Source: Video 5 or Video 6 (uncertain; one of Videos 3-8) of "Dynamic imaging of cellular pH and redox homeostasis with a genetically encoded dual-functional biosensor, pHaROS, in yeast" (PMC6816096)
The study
The authors build a fluorescent probe, pHaROS, that joins iLOV (redox-sensitive) to mBeRFP (pH-sensitive), and use it to follow both properties in living cells.

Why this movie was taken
It belongs to a set of single-cell recordings of wild-type budding yeast (Saccharomyces cerevisiae BY4741) under normal growth conditions, with the probe targeted to the nucleus by an NLS. Imaging was by spinning disc confocal at 30 °C. One panel shows a pseudocoloured ratio image: either pH (scale 5.0 to above 7.4) or Eh (scale -310 to -250, presumably mV). Colours are ratio values, not separate markers. The yellow outline is not explained in the text; it probably marks the cell edge. One frame every 5 min; the printed clock runs from 0 to 300 min. No scale bar is visible.

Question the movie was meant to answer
How do the nuclear ratio signal and the shape of this cell behave over five hours, if they change at all?

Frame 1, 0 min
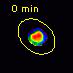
This budding yeast cell carries pHaROS in its nucleus, held there by the NLS, so the probe reports nuclear chemistry: mBeRFP responds to pH and iLOV to redox state. From other work, yeast keeps its cytosol near neutral by pumping protons out through Pma1 and into the vacuole through the V-ATPase, while NADPH-driven glutathione reductase keeps the glutathione pool strongly reduced. Protons, buffers and glutathione pass through nuclear pores, so the nucleus probably follows the cytosol closely. The experiment asks whether that balance holds over five hours. By its place among the supplementary videos, this is most probably the Eh (redox) half of a pair titled as a cell that cannot enter S phase; a partner recording of what looks like the same cell is then the pH half.

At the start, the cell has one compact, roughly round nuclear domain, slightly off centre, and the rest of the cell is nearly signal-free, as expected if the NLS retains the probe well. The outlined cell is a single ovoid with no bud drawn, and the nucleus is not stretched, which fits an unbudded interphase cell. The ratio is high in the nuclear core and low at its rim, but a steady redox gradient is unlikely over such a short distance; weak, blurred edge signal probably distorts it. The core gives the safer baseline.

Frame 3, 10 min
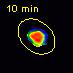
The nucleus holds its displayed chemistry, most probably redox state, steady over these ten minutes: the core ratio stays within the same narrow band, as expected if glutathione reduction is keeping pace with metabolism. The band lies near the top of the display scale, so a large rise would be cut off. This recording says nothing about pH by itself.

The core narrows slightly at 5 min, then is clearly broader and more angular by 10 min, while the whole nuclear signal expands by only about a fifth. Real growth this fast is unlikely, because yeast nuclear volume generally follows cell volume, which changes little in minutes; more probably the nucleus turned or moved within the thin confocal section. By 10 min a small corner also stands out from the weak rim, on the side facing the nearer cell pole. The partner recording of this cell shows a corner in the same place at the same time, so the nuclear envelope is probably being drawn out there, though what pulls or pushes it is not labelled. The nucleus remains single and unstretched, with no sign of anaphase.

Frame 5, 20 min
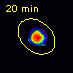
The nucleus still holds its displayed chemistry steady: its centre stays in the same ratio band through 20 min, while the high-ratio core becomes smaller and rounder and a low-ratio rim now surrounds it. A real redox shift should move the centre too, because glutathione and the probe diffuse across a nucleus about 2 µm wide within seconds or less. The shrinking core therefore more likely reflects the nucleus shifting or turning in the optical section.

At 15 min one flank carries a square-ended foot with a raised-ratio edge, gone by 20 min, when a corner again stands out from the rim toward the nearer cell pole. The foot is too brief and sharply cut to read as anatomy. The corner is better supported, because the partner recording of this cell shows it in the same place at both times: a small protrusion of the nucleus, perhaps where microtubules meet the spindle pole body. The nucleus stays single and compact, so mitosis is not visible. The cell outline is the same in every frame, so it cannot measure growth, but the authors draw buds separately in their companion recordings and mark none here.

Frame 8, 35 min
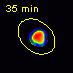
The nucleus keeps its displayed chemistry steady through 35 min. Its centre stays in the same ratio band, and the core that had shrunk by 20 min has broadened again without the centre moving. That recovery supports reading the earlier shrinkage as the nucleus shifting in the optical section, not as a redox change.

The nucleus keeps its corner toward the nearer cell pole at 25 min, in the low-ratio rim rather than the core, shows it only faintly at 30 min and has lost it by 35 min. The partner recording shows a short spur there at 25 and 30 min and none at 35 min, so a small nuclear protrusion probably persisted for about 20 min and then drew back. A microtubule pulling through the spindle pole body could do this, but neither is labelled.

The core itself lengthens obliquely at 25 min, is rounder by 30 min and has one flattened side by 35 min. This is probably not early anaphase: in budding yeast the spindle normally stretches the nucleus through the bud neck into an hourglass and then two lobes, and nothing here continues that way. Rotation or edge noise could reshape the core this quickly.

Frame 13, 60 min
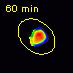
The nucleus still keeps its central chemistry in the same ratio band through 60 min, but its signal becomes one-sided. The core is round at 40 min and lengthens obliquely by 45 to 50 min, across the short axis of the cell. By 55 min a small corner at one end of that axis has a raised ratio, and by 60 min that whole flank has lost its low-ratio rim and has a ragged, higher-ratio edge, while the opposite flank keeps its rim.

A real one-sided pH or redox change is unlikely, since diffusion would even it out. If the channels were recorded in turn, nuclear movement between exposures could raise the ratio on one edge and lower it on the other. The taper might instead be microtubules pulling the nucleus toward a bud neck before anaphase, but no bud is visible, and the nucleus stays single and away from the cell edge. Whether the asymmetry persists should help separate these explanations.

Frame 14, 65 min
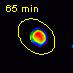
The nucleus loses its one-sided taper within five minutes and is compact again by 65 min, while its centre stays in the same ratio band. The ragged, raised edge is gone and the low-ratio rim has returned around most of the nucleus, leaving only a narrow intermediate-ratio strip on the formerly tapered flank. That quick reversal weakens the idea of a nucleus being drawn toward a bud neck before anaphase, since a nucleus committed to division would normally stay at the neck or stretch through it. It fits better with a brief microtubule tug, or with nuclear movement between the two channel exposures, and these frames cannot separate the two.

The core is now slightly longer along the cell's long axis rather than across it, probably because the nucleus turned or relaxed. A small signal has appeared at the edge of the field, well outside the outline, perhaps a neighbouring cell's nucleus; nothing links it to this cell.

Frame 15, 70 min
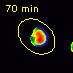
The nucleus still holds its central chemistry in the same high-ratio band at 70 min, but the asymmetry has returned on the flank that tapered at 60 min. That flank again has a ragged, raised-ratio edge in place of its low-ratio rim, while the opposite rim persists. A lower-ratio notch now indents the core into a bean shape. Diffusion should erase a real pH or redox pocket this small, so the notch more likely marks less probe or poorer signal, perhaps where the nucleolus lies or a vacuole presses in; neither is marked, and it appears in only one frame.

The neighbouring signal has grown at the field edge, consistent with another nucleus moving into view or focus. Its visible side also lacks a low-ratio rim, on the same side as in this nucleus. That favours a small offset between the two channel exposures over microtubule pulling on one nucleus, though only a sliver of the neighbour is visible. This nucleus remains single, with no sign of anaphase.

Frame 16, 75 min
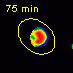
The nucleus keeps its central chemistry in the same high-ratio band at 75 min. The highest-ratio core spreads and evens out, but earlier cores shrank and recovered by similar amounts, so this is not evidence of a pH or redox shift. The notch remains on the same flank, now smaller and enclosed by higher-ratio signal, giving the core a C shape. Lasting two frames makes chance noise less likely and favours a probe-poor structure, perhaps the nucleolus, which usually lies against the envelope. A ratio should cancel probe amount, but background weighs more where signal is weak. A vacuole pressing in remains possible, though the nuclear outline is rounder than at 70 min.

The raised-ratio flank still faces a low-ratio rim on the opposite side, the paired pattern expected if the two channels are slightly offset. The neighbour has shrunk to a sliver, so it can no longer test that idea. The nucleus shows no stretching toward anaphase.

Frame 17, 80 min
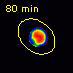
The nucleus again holds its central chemistry in the same high-ratio band at 80 min, while the one-sided pattern of the last two frames disappears. The raised-ratio flank has gone and a low-ratio rim encircles the nucleus, much as it did at 20 min. Reversal within one interval, with the centre unchanged, fits a nucleus that sat still between the two channel exposures this time, rather than a local pH or redox recovery.

The enclosed notch has also gone, leaving a shallow flattening of the core on about the same flank, where the low-ratio rim is widest. This weakens my earlier preference for the nucleolus: the notch may have been ordinary low-ratio rim, trapped between the core and a raised edge created by the channel offset. A nucleolus or vacuole against that flank could still explain the flattening.

The nucleus stays single and nearly round, with no sign of anaphase. The neighbour's signal has left the field or focus.

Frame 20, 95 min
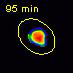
The nucleus still holds its displayed chemistry steady through 95 min: its centre stays in the same high-ratio band, and the slightly patchier core at 90 and 95 min is no larger a change than earlier flicker. If this is the Eh channel, that supports steady redox control only. In the partner recording, most probably pH, the region at the top of the scale has spread from about a quarter of the nucleus at 0 min to about three quarters, so pH may be rising.

The nucleus's shape is less settled. The core fills out to an oval at 85 min, turns angular at 90 min and tapers to a point by 95 min, directed along the cell's long axis toward the nearer pole. The 60 min taper ran across the short axis, so the two are probably different events. The partner recording shows a corner at the same place at 95 min, which makes edge noise unlikely. Cytoplasmic microtubules on the spindle pole body, which sits in the yeast nuclear envelope, could draw out such a point. The nucleus remains single and well inside the outline, with no anaphase stretch.

The intermediate-ratio edge also shifts along one side of the nucleus, which fits movement between exposures better than a fixed channel offset.

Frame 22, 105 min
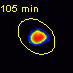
The nucleus keeps its central ratio in the same high band through 105 min. The core looks a little more uniformly high at 105 min, but earlier frames varied by about as much, so I would not call it a redox shift.

Its shape is what changes. The taper seen at 95 min is gone from the core by 100 min, when only the weak rim still bulges toward that pole, and by 105 min the nucleus forms a new, blunter point, swung roughly 30 degrees away from the long axis but still on the half facing the pole. A nearly continuous low-ratio rim follows the core around the point, with no raised-ratio edge, so movement between exposures explains it less well than the 60 min taper. The partner recording of this cell shows a protrusion throughout, swinging the same way, so a real deformation that swivels is the best reading. Microtubules pulling on the spindle pole body as they probe the cortex could do this, but neither is labelled. The nucleus does not advance toward the pole and remains single, with no anaphase stretch.

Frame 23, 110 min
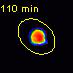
The nucleus draws most of its point back in between 105 and 110 min, and its core becomes compact again, rounded on one side and squared off on the other. A small corner remains, mostly in the low-ratio rim, and it has turned back toward the long axis and the pole that the 95 min taper faced.

From 95 to 110 min every protrusion lies on the half of the nucleus facing that pole, so one swivelling attachment is likely. The partner recording shows a small spur at the same corner at 110 min, which argues against edge noise. The spindle pole body, with microtubules searching the cortex, is a reasonable guess; a finger of excess nuclear envelope is another, and nothing here marks either. The nucleus stays single and does not advance toward the pole, so anaphase is not visible.

The centre keeps its high ratio. The slightly lower values on the flank away from the corner are within earlier flicker, so the displayed property, probably redox, still appears steady.

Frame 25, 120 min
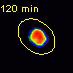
The nucleus loses the corner it kept at 110 min and settles into a plump oval by 120 min, lying roughly along the cell's long axis with a blunt end toward the pole the corner had faced. A microtubule tug that relaxed would fit, but so would a nucleus turning in the optical section. The partner recording still shows a blunt bulge on that side, so the protrusion has probably shortened rather than vanished.

The whole nuclear signal is now about a tenth larger in area than in the first hour, and the partner recording shows a similar gain. Modest swelling of the nucleus is possible, though a change of focus would look the same.

At 115 min the core is briefly indented on one flank, and a ragged, raised-ratio edge lies just beside the dent. Both are gone by 120 min, when a low-ratio rim again surrounds the nucleus. That dent lies on the same flank as the one at 70 and 75 min, so a structure inside the nucleus may contribute as well as movement between channel exposures.

The core is at its fullest so far at 120 min without leaving its ratio band, so the displayed property still appears steady. The elongation is modest, without a waist or advance toward the pole, so nothing marks it as anaphase.

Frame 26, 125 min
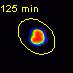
The nucleus loses its oval shape between 120 and 125 min: the blunt end toward the pole withdraws, and the core becomes bean-shaped, with a shallow dent on the flank facing roughly the opposite way. This dent has a low-ratio rim all round and no ragged raised edge, so movement between channel exposures does not explain it.

Lower and intermediate ratios fill the dent, while the wider nuclear outline bends in only slightly and the partner recording shows a smoothly rounded nucleus on that flank. A probe-poor region just inside the envelope therefore fits better than a vacuole pressing in. The nucleolus is the likeliest candidate: in interphase yeast it lies diametrically opposite the spindle pole body (PMC5201014), and the partner recording shows a spur at this time on the side opposite the dent. Neither structure is marked.

The two lobes stay broadly joined and the nucleus gets no longer, so this is not anaphase. The centre keeps its high ratio, so the displayed property, probably redox, still appears steady.

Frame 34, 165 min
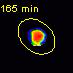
The nucleus goes on changing shape without dividing. The bean-shaped dent of 125 min nearly flattens at 130 min, returns strongly at 135 min, is faint at 140 min and gone by 145 min, always on about the same flank. From 140 to 160 min a small corner or point appears at times on the opposite half, which faces the pole of the 95 min taper. The partner recording shows a spur there through 150 min, so that protrusion is probably real; a repeated microtubule tug on the spindle pole body would fit, although neither is labelled.

At 165 min a foot with a ragged, raised-ratio edge replaces the low-ratio rim on one flank. The partner recording has no foot there, so its straight-cut end more likely comes from the channel exposures and masking of weak pixels.

In other work, BY4741 often doubles in about 1.5 to 2 h at 30 °C, and a companion cell filmed every 5 min buds and divides its nucleus within 75 min. The absence of nuclear division or a marked bud by 165 min therefore suggests a cell held in G1, as the likely video title states; the cause is not shown. The core is patchier in places, but within earlier flicker.

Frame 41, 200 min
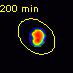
The nucleus keeps reshaping without dividing, while its centre holds the same high-ratio band. The foot seen at 165 min shrinks to a small tail by 175 min and is gone by 180 min; the partner recording shows no matching foot, so it still looks like an edge effect.

At 175 and 180 min the weak rim forms a corner toward one cell pole, and at 185 min that flank has a raised-ratio edge; both are gone by 190 min. The partner recording shows a corner there from 175 to 190 min, so the nucleus probably does protrude on that side, though the core barely follows. At 200 min the partner recording shows a thin spur toward the same pole, reaching about a quarter of the nuclear diameter, that this channel does not register. Its weak signal may fall below what is displayed here.

By 195 min the flank facing roughly away from that pole is slightly dented, and by 200 min the core is clearly bean-shaped, inside a nearly smooth low-ratio rim, as at 125 min. A dent opposite a protrusion is where the nucleolus would lie if the protrusion marks the spindle pole body, but neither is labelled. With no separating lobes, this is not visible anaphase, so the cell still looks held before division.

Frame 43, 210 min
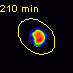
The nucleus keeps its one-sided shape for another ten minutes. At 205 min the core widens away from the dent, and by 210 min the dent has opened into a long, shallow hollow on the same flank, bordered by a broad low-ratio band. A dent that lasts at least 15 min is less likely to be a chance slice or movement between channel exposures. The weak outer signal still curves smoothly past the hollow, and the partner recording also has a rounded nucleus there, so the probe-poor region probably lies inside the envelope. I lean toward the nucleolus, which forms a crescent there in yeast, over a vacuole pressing in.

On the opposite half, the partner recording shows the thin spur toward the cell pole persisting at 205 and 210 min; in this channel only a small bulge of the weak rim appears on that side, at 210 min. The nucleus therefore keeps an axis, with the hollow at one end and a protrusion at the other, as expected if the spindle pole body faces the nucleolus.

Within the core, one half reads slightly lower than the other. Diffusion should erase a real difference over this distance, and the shift is within earlier flicker, so the displayed property still appears steady. The nucleus remains single, with no anaphase stretch.

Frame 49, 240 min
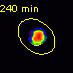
The nucleus keeps its central ratio in the same high band through 240 min, and the lower half of the core seen at 205 and 210 min evens out by 225 min, so it was passing flicker rather than a local chemical change.

At 225 min the nucleus extends a thin thread from its rim toward the nearer cell pole, and at 235 min a small raised-ratio corner lies on the same side. The partner recording shows a narrow spur there from 215 to 240 min, about a quarter to a third as long as the nucleus is wide and sometimes bulbous at its tip. This channel catches it only now and then, probably because its signal is weak. A microtubule pull or a finger of surplus nuclear envelope could form it; neither is labelled.

The hollow on the opposite flank flattens from 215 to 225 min, returns as a clear dent at 230 min and is gone by 240 min, when the core is smaller and rounder. A nucleolus turning in and out of the optical section could do this. At 240 min the adjoining flank has a sharply cut, raised-ratio edge, so movement between channel exposures probably contributes.

The nucleus remains single, with no anaphase stretch or marked bud, and after four hours an arrested cycle looks likely.

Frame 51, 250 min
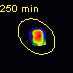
The nucleus keeps its central ratio in the same high band through 250 min while its profile reshapes again. The core widens toward the cut flank by 245 min, then narrows by 250 min into a blunt oblong lying oblique to the cell's long axis. The extra length is modest, with no waist and no move toward the cell edge, so this is not visible anaphase; a nucleus turning in the optical section would be enough.

The sharply cut flank keeps raised-ratio pixels, ending at 250 min as a very high corner, while low-ratio rim persists on the other sides. A true redox pocket there should diffuse away in well under five minutes, so the extreme ratio is probably an edge effect, perhaps a slowly varying channel offset. The corner's position is more informative: it lies where the 225 min thread and the 235 min corner stood, toward the nearer pole. The partner recording shows a spur there at 245 min that has almost withdrawn by 250 min, leaving a stub at the same place. The corner is therefore probably the base of a real nuclear protrusion, even though its ratio should not be trusted.

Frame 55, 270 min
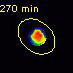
The nucleus holds its central ratio in the same high band through 270 min while it carries a protrusion toward the nearer cell pole. The raised corner seen at 250 min lengthens into a thin spur by 255 to 260 min, pointing roughly along the cell's long axis, then shortens to a blunt corner by 265 min and a rounded, raised-ratio edge by 270 min.

That apparent retreat is probably not real. The partner recording shows a spur at the same place at 255 and 260 min, and at 265 and 270 min a narrower, longer finger about a third as long as the nucleus is wide. As the finger thins, its signal here may fall below what is displayed. Agreement between the two recordings makes a real projection of the nucleus likely, while the raised crescent at 270 min, opposite a low-ratio rim, is what a small channel offset would produce. A tug through the spindle pole body could draw the envelope out; so could surplus envelope. The extreme ratio in the spur says little about redox.

The core shrinks at 260 min and broadens again by 265 min, within earlier flicker. The nucleus neither follows the spur toward the pole nor forms a second lobe, so it still shows no anaphase after four and a half hours.

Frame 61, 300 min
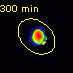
The nucleus ends the five hours as it began, compact and single, with its centre in the same high-ratio band, just below the top of the scale. If this is Eh, redox state was stable, though at the oxidised end of the display. In the partner recording, most probably pH, nearly the whole nucleus has by now reached the top of the scale, so stability in one property does not extend to the other.

The raised edge of 270 min is gone by 275 min. The core narrows with a slight dent at 280 min and is a smooth oval by 290 min. A corner returns at 285 min on the flank that carried the spur, and a small raised-ratio tip lies there at 300 min, while the core stays round behind it. The partner recording keeps the finger until 290 min; at 295 min its tip shows as a separate spot and at 300 min neither is seen. The tip may have pinched off or its neck may have become too thin to detect, and one frame cannot decide.

No frame shows anaphase, and no bud is marked, although the authors outline buds in their companion recordings. Together these support an unbudded cell arrested or long delayed before S phase, as the likely title says, but nothing here measures DNA replication.

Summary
PHaROS reports nuclear chemistry in this yeast cell, through mBeRFP for pH or iLOV for redox state. By its place among the supplementary videos, this is most probably the Eh (redox) half of the pair titled as a cell that cannot enter S phase; another recording of what looks like the same cell is then the pH half.

The nuclear centre stays in one high-ratio band from 0 to 300 min, as expected if NADPH-driven glutathione reduction keeps pace with metabolism. The low-ratio rim is probably an edge effect, since diffusion should erase a real gradient across so small a nucleus.

The nucleus keeps changing shape but stays single. Its core is dented on one flank at times, and on the opposite half, facing the nearer cell pole, it repeatedly forms corners, points and, at 225 and 255 to 260 min, a thin spur. No anaphase and no bud are seen.

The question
For the displayed property the central ratio shows no sustained drift over five hours, only flicker. It sits near but just below the top of the scale, so a large rise would be cut off, and without calibration the smallest detectable change is unknown. This does not show general homeostasis: in the partner recording the top-of-scale area spreads from about a quarter of the nucleus to nearly all of it. If that is pH, it probably rises past 7.4, although the wild-type cytosol has been measured at 7.5 with another probe (PMC3435413) and bleaching is not excluded.

Nuclear shape fluctuates reversibly, and the signal is about a tenth larger near 115 to 130 min than in the first hour. Cell growth is not answered, because the outline is fixed. The authors outline buds in companion recordings, so its single ovoid does indicate that they marked none.

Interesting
First, the cell neither buds nor divides in 300 min, while a companion cell filmed every 5 min buds and divides its nucleus within 75 min. I am fairly confident of a long delay before budding, less so of its cause. Light damage depends on accumulated dose (PMC7718758), so varying the dose, with Whi5 to mark G1 and a DNA stain, would test it.

Second, the dent recurs on one flank at 70 to 75, 125, 135, 200 to 210 and 230 min, roughly opposite the protrusions. In interphase yeast the nucleolus lies opposite the spindle pole body (PMC5201014), so a probe-poor nucleolus is the leading guess, with moderate confidence. Movement between channels contributes at 70 to 75 min. Nop56 and Vph1 tags would separate it from a vacuole.

Third, the protrusion is probably real: the partner recording shows it at the same place at 10 to 30, 95 to 150, 175 to 190 and 200 to 290 min, at its longest about a third as long as the nucleus is wide, with a separate tip at 295 min. Microtubules may pull through the spindle pole body; surplus envelope, or nuclear material being shed toward a vacuole, are alternatives. Tagged Spc42, Tub1 and Nvj1 with nocodazole would distinguish them.

